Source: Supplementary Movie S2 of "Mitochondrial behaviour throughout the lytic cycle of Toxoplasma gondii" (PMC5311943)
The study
The authors look at the shape and position of the single mitochondrion of the parasite Toxoplasma gondii (tachyzoite stage) at different steps of its lytic cycle: inside a host cell, outside it, and during entry into a new one.

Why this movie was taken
To follow mitochondria live in parasites that start inside a host cell and are induced to leave it (egress) with the calcium ionophore ionomycin. Parasites (RH-based line) grow in human foreskin fibroblasts and carry an endogenous YFP tag on TGME49_215430, a marker of the mitochondrial periphery. Left panel: brightfield merged with the YFP signal (green). Right panel: the YFP signal alone in greyscale. Live DeltaVision imaging at 37 °C, one image every 10 s for 5 min in total; 2 µM ionomycin was added after the first 2 to 4 time points. No clock or scale bar is visible in the frames supplied.

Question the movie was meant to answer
What are the shape and position of the mitochondrion in each parasite over the course of the recording, before and after ionomycin is added?

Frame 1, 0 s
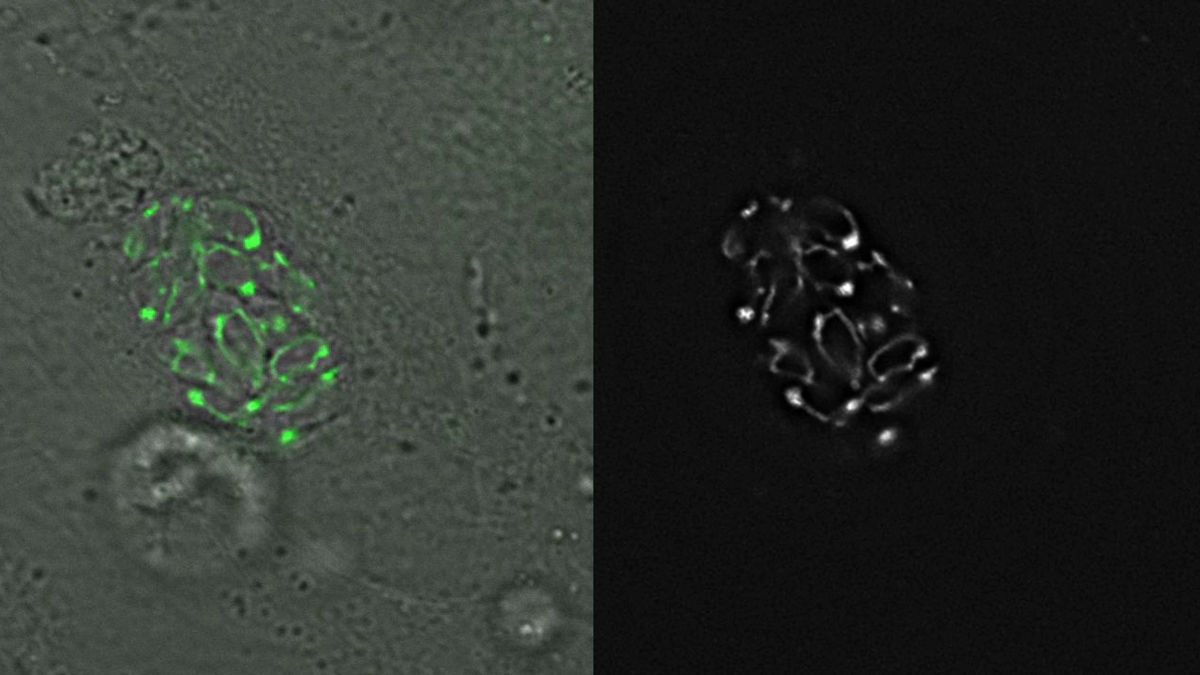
Toxoplasma tachyzoites are growing inside a fibroblast, packed together as they normally are within a parasitophorous vacuole, the membrane-bound compartment where they divide. Each has a single mitochondrion, and the YFP-tagged protein marks its periphery. In intracellular tachyzoites this organelle is known to form a lasso stretched just beneath the pellicle, probably held there by contacts with the inner membrane complex.

The experiment will use ionomycin to raise parasite calcium. In other work, that triggers microneme secretion, including a perforin that permeabilises the vacuole, and switches on actomyosin gliding, so parasites leave within minutes. Extracellular parasites more often have mitochondria retracted from the periphery, so the question is whether that remodelling accompanies exit or comes later.

At this first time point, before ionomycin, the parasites are still intracellular and clustered, with no sign of egress. Several mitochondria form nearly complete loops tracing the cell outline, clearest in the lower half of the group, as expected for lassos. Others appear as arcs, strands or isolated spots, probably because one focal plane cuts tilted loops, so they need not be fragmented. Many loops carry a bright knob, perhaps a local thickening of the organelle or a stretch running along the optical axis.

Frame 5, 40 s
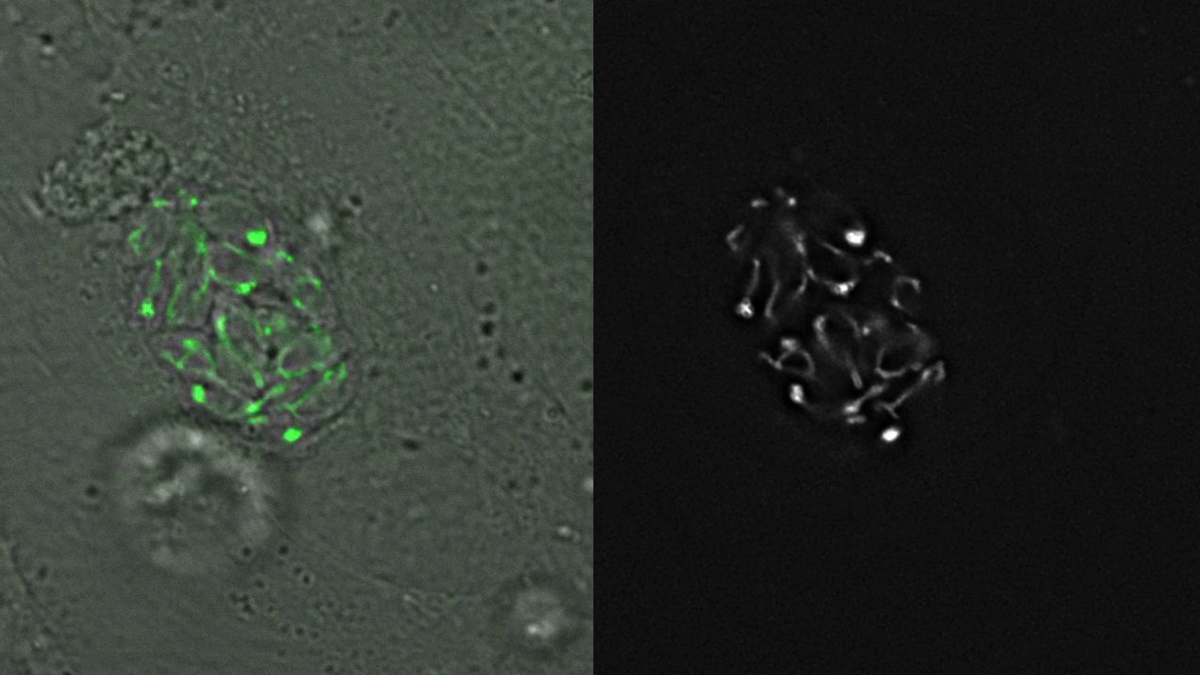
The parasites are still inside the host cell, packed in the same arrangement, and none has left. By the protocol ionomycin should go in between about 10 and 30 s, but the culture looks undisturbed until a loose body drifts over the group at 40 s, and no calcium or secretion reporter is present. Either the drug has only just arrived or its effects are still silent. In other work, a related ionophore took about 1.5 min to permeabilise the vacuole (PMC3514314), so quiet parasites now are expected.

The mitochondria change profile gradually, at a steady pace from 0 to 40 s. The loop at the upper edge loses its thin arc while its bright knob stays, the central loop opens on one side, and a short hook appears in a parasite on the flank. Untreated intracellular parasites filmed at the same interval in this study show about as much change per 10 s, with parts of their loops fading and returning. These changes therefore need no drug effect: normal movement of the organelle, slight tilting of parasites and small focus changes could all contribute. Most knobs keep their places and long strands still follow the cell edges, so there is no convincing retraction or fragmentation.

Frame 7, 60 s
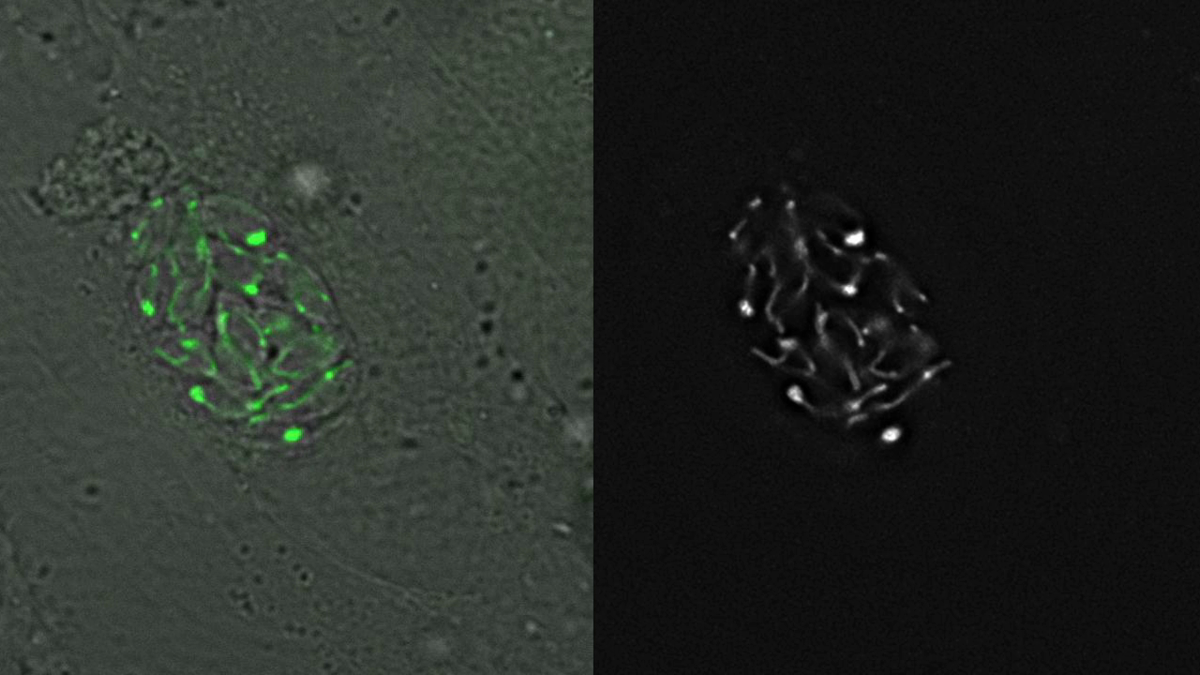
The tachyzoites remain in their vacuole in the same arrangement, with no sign yet that gliding has started: most of the bright mitochondrial knobs keep their positions, and a smooth boundary, probably the vacuole's edge, still encloses the group at 60 s.

The mitochondria remain lassos near the cell edge. The upper parasite's thin arc returns at 50 s, and the central loop is nearly complete again before looking more open at 60 s. The flank hook becomes a longer arc and then a pair of strands, while a neighbouring mitochondrion shrinks to a compact spot. Loops that open and recover within 10 s fit changes in focal plane, parasite tilt or the normal movement of a lasso better than lasting retraction; resting, untreated parasites in this study show similar gaps that close again.

The medium was probably disturbed in this interval. Two loose round bodies over the host layer vanish between 50 and 60 s, and the transmitted light falls by about 14% between 40 and 60 s. If that was the ionomycin addition, the drug arrived later than the protocol suggests and calcium may only now be rising.

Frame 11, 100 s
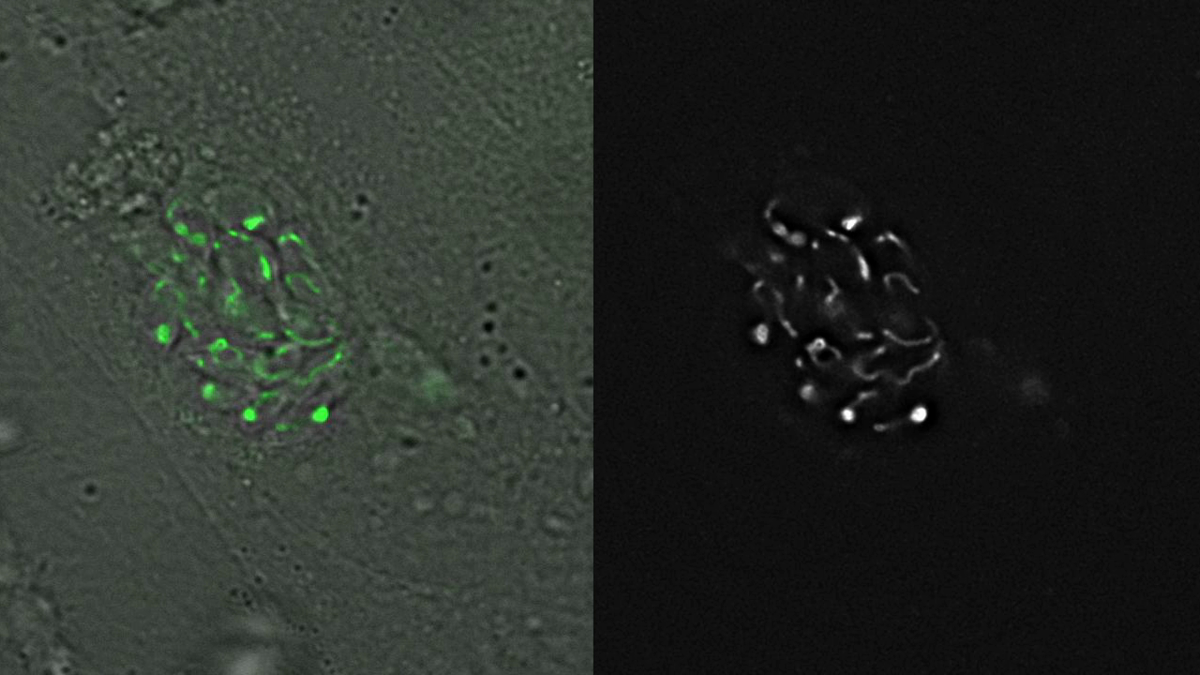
The tachyzoites have switched from resting to active, and egress has probably begun. The group is nearly still at 70 s, apart from small changes in mitochondrial profile. From 80 s mitochondria in the upper and central parasites change course from frame to frame, and by 100 s the knob at the lower edge has jumped sideways, so the parasites themselves are twisting and sliding past one another. This fits calcium-driven motility.

The smooth vacuole edge is hard to follow after 70 s, which could mean perforin-weakened membrane or only a focus change. At 100 s an elongated, out-of-focus body with weak YFP appears just outside the group. It is probably the first parasite leaving, since gliding at a micron or more per second would carry it about a cell length within one interval.

Most mitochondria still appear as peripheral arcs and strands, and one on the flank shows a small ring. Motility therefore starts without obvious wholesale retraction, although the probable escapee is too blurred to judge.

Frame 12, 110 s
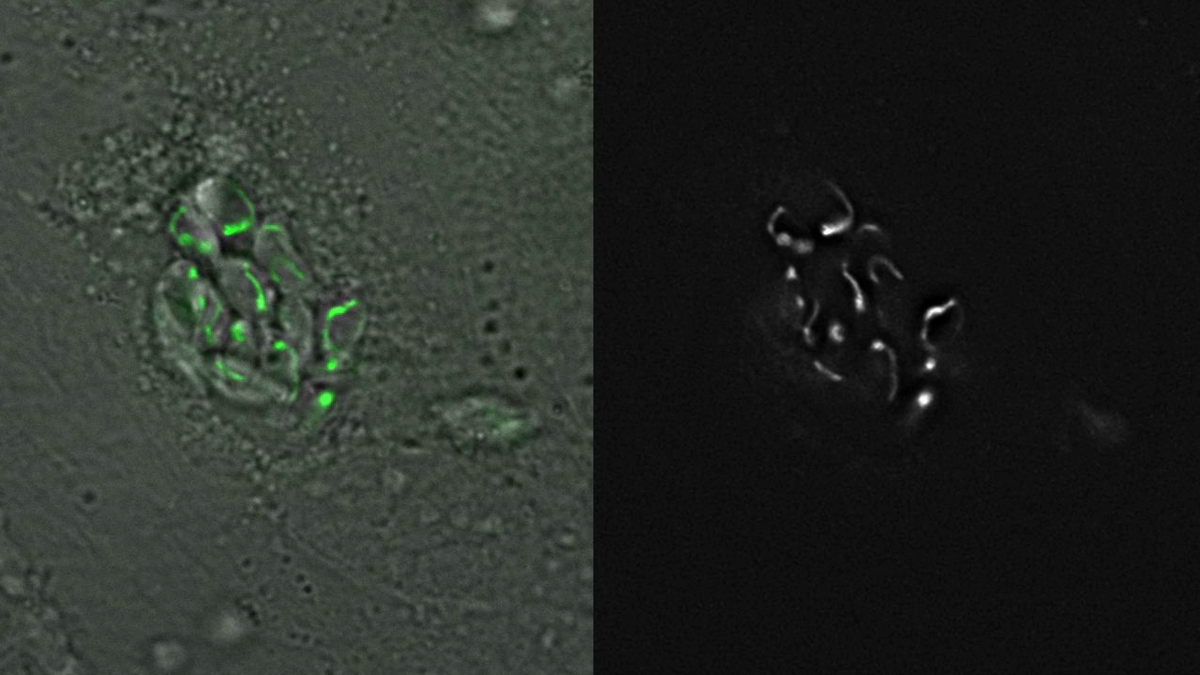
The vacuole's contents are now dispersing, and the body outside the group is confirmed as an escaping tachyzoite. It has a clear spindle outline and has advanced more than half a cell length in 10 s, consistent with gliding. A second parasite now bulges from the same flank, and the lower edge has lost its row of mitochondrial knobs, so parasites there have moved away or out of the plane.

The remaining tachyzoites have separated, with sharp outlines and dark gaps between them, while the surrounding host cytoplasm looks more granular. Probably the vacuole and host membranes have become permeable: losing host cytosol would lower the refractive index around the parasites and sharpen their edges. A focus shift also contributes.

The mitochondria still hug the periphery. The upper parasite has a thick segment continuous with a thin arc along its edge, and the flank parasite shows a similar partial loop. That supports lassos surviving the onset of motility, though the escapee's faint, blurred mitochondrion remains unreadable.

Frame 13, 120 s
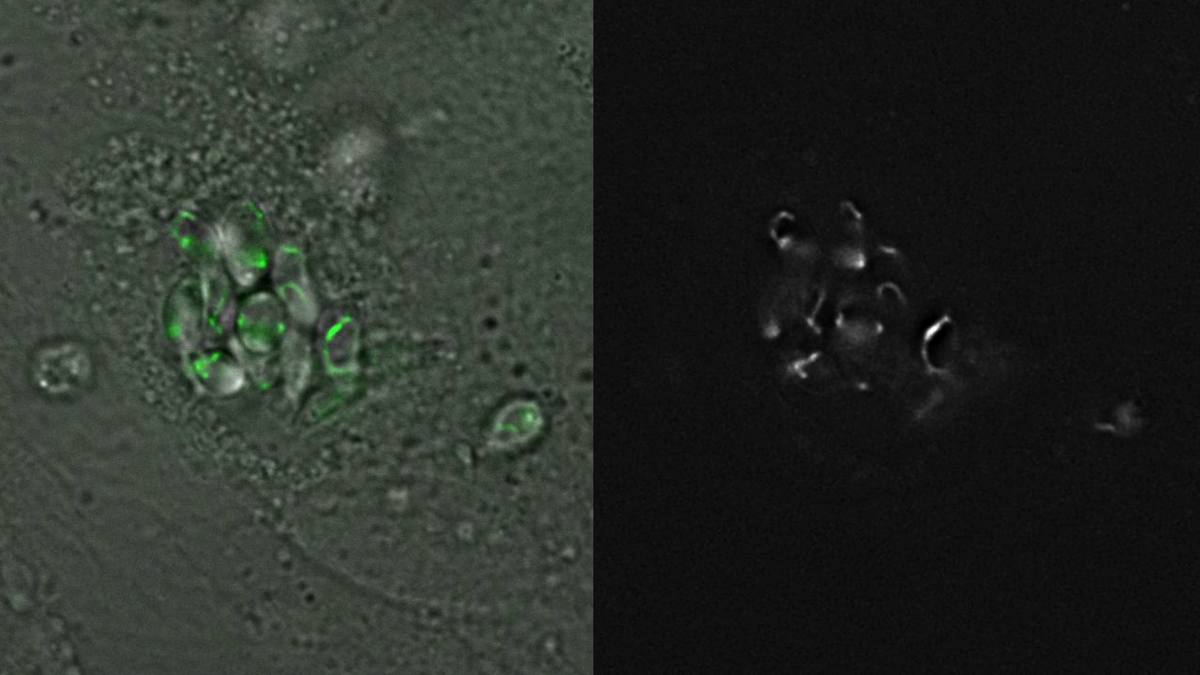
Egress is spreading through the group. Beside the flank parasite, which has stayed nearly in place, a slender pointed tachyzoite now lies out of focus where a bright mitochondrial knob was, and a fainter blurred streak with weak YFP extends outward. Both are probably parasites gliding out above or below the imaged plane.

The first escapee has advanced less than half its earlier length, and its spindle outline has become a short teardrop. It has probably tilted or begun to twist as it glides, rather than truly shortened.

Its mitochondrion is now partly readable: a short strand near one edge plus a blurred patch, so signal still spans much of the cell instead of forming one collapsed mass. One plane cannot show whether the lasso is complete. Within the group, a central parasite has turned end-on, with YFP spots on opposite sides of its round profile, as expected for a cross-cut peripheral loop. The flank parasite's loop is more complete, again arguing against prompt retraction.

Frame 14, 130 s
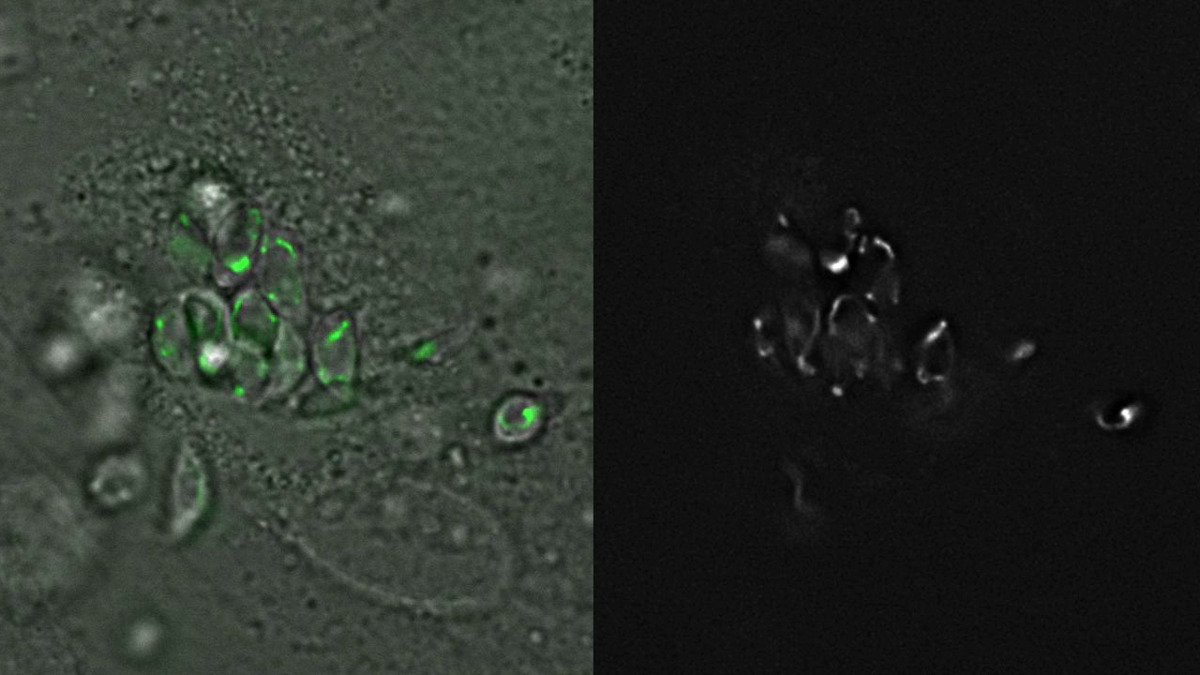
Egress now runs in more than one direction. A spindle-shaped tachyzoite lies beyond the lower edge of the group, roughly a cell length from it, where none was visible at 120 s. It probably glided out within this interval, although it could have dropped in from another plane. Its mitochondrion is a faint, wavy strand along one side, so it still reaches along much of the cell after exit.

The outward streak beside the flank parasite now carries a compact YFP spot. This could be a collapsed mitochondrion or just a short section of a tilted loop. The first escapee has stopped advancing and looks rounder, as if turned upright. Its mitochondrion is now a thick knob continuous with a thin arc, so it is curved rather than collapsed into one mass. A knob with a tail is also the 'sperm-like' intermediate described just after egress (PMC7018656), but knobs with arcs were present before exit, so this view cannot separate the two.

Parasites still inside keep shifting: the central one changes from opposite spots to an arch, as a rotating lasso would, while the flank parasite keeps its partial loop. A smooth oval, probably the host nucleus, whose outline was already faint at 110–120 s, is now clear, consistent with host permeabilisation or a focus change.

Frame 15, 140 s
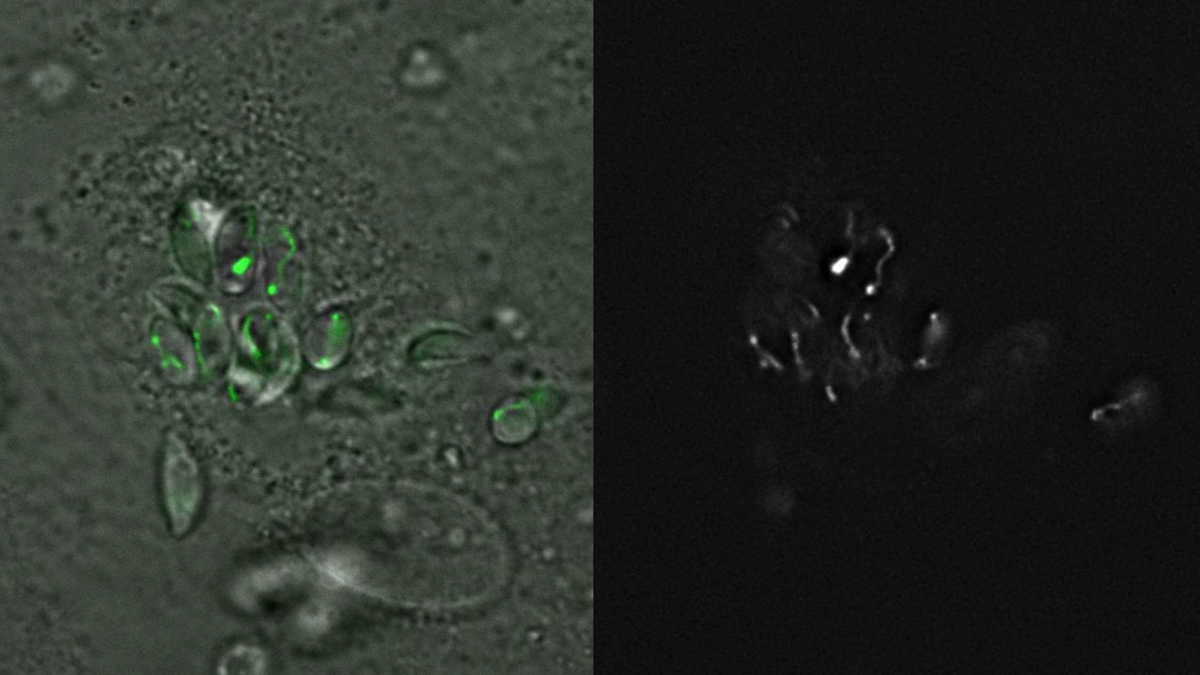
The tachyzoites are now mostly turning in place, with little net escape. The two already outside have barely advanced: the spindle below the group has shifted only slightly, and the first escapee keeps its position. Tachyzoites are known to glide in bouts with pauses and twirls, which would fit. Beside the flank parasite, the outward streak has resolved into a crescent-shaped tachyzoite, and the slender one nearer the group has slid slightly outward. In the group, another crescent profile now arches over its neighbours.

The mitochondria change outline as these cells roll. The central arch becomes a long strand down one side, an upper parasite shows a sinuous strand ending in a knob, and the flank loop gives way to end spots joined by haze, probably the lasso seen obliquely. Outside, the first escapee has a thin edge strand continuing into blur. The spindle's wavy strand and the crescent's compact spot have both dissolved into haze, so that spot is weak evidence of collapse.

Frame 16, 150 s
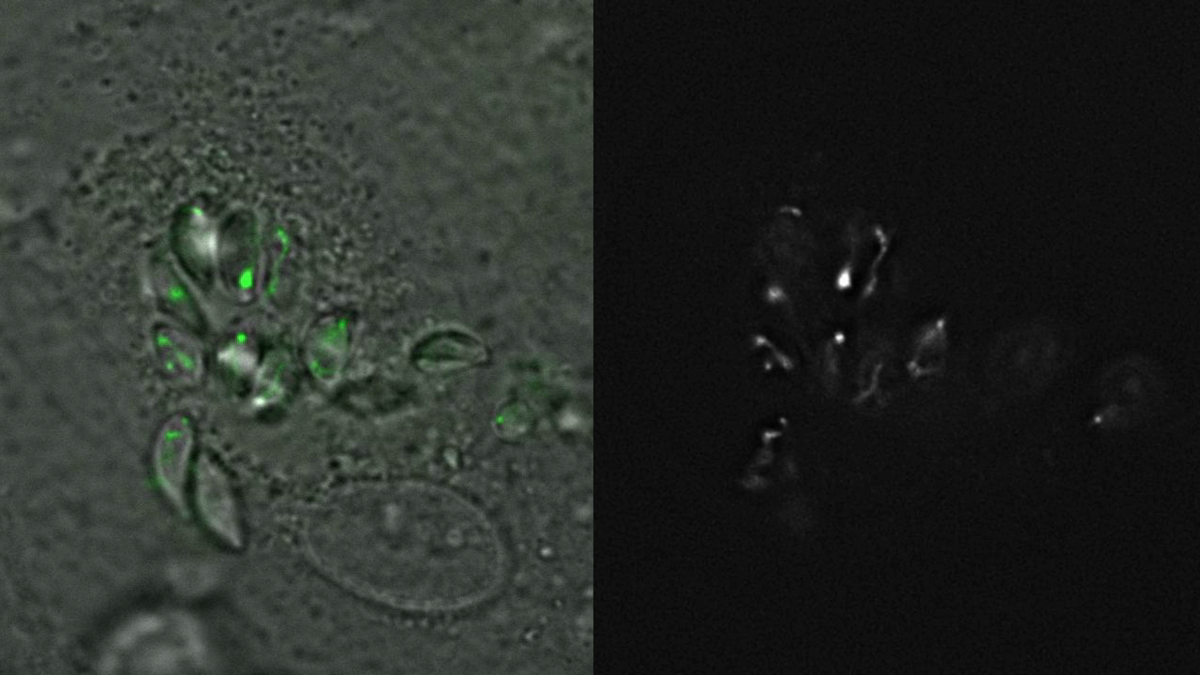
Egress has picked up again, with a second tachyzoite now lying beside the spindle below the group. It probably came from the group's lower flank, where the parasite with a long side strand at 140 s is missing. That path is a little over a cell length in 10 s, which suits gliding. The earlier spindle, recognisable by its faint haze, has probably swung aside and tilted, pushed or gliding itself.

The newcomer's mitochondrion is the clearest yet outside: a spot and short strand near the inner end, plus a patch along the opposite outer edge. Signal therefore still spans much of the cell just after exit, although one plane cannot show a continuous lasso.

The flank parasite's end spots and haze now resolve into a nearly closed loop, supporting an oblique view at 140 s. Central parasites have turned steeply, one showing a single spot. The first escapee also shows only a spot and diffuse haze, which defocus could explain without collapse.

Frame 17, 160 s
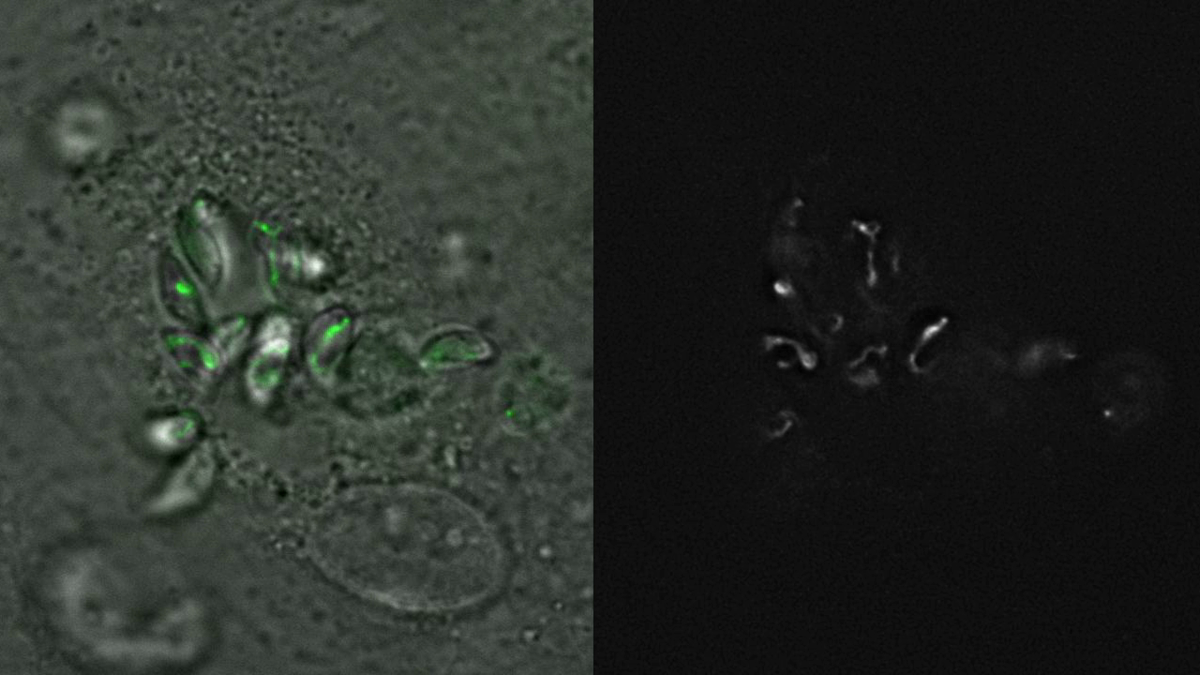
The tachyzoites are still actively turning, and another has probably left its place in the upper part of the group. The parasite carrying the brightest mitochondrial knob at 150 s is gone, leaving a smooth gap, while a bright, out-of-focus body now lies just beyond the neighbouring strand. It may be that parasite tilting or gliding out of the plane, though its identity is uncertain. Below the group, the two escaped parasites have pivoted rather than travelled on: one has tipped up into a short, rounded profile, and the other's outer tip has swung to the opposite side.

The mitochondria change view accordingly. In a parasite at the edge of the group, separate spots become a thick curved hook, suggesting they were sections of one continuous organelle. The flank loop is now a thick strand with a thin tail. Outside, the tipped-up parasite shows a small hook, and the crescent shows a patch reaching toward an end spot. The first escapee remains a spot in haze, so collapse is still unproven.

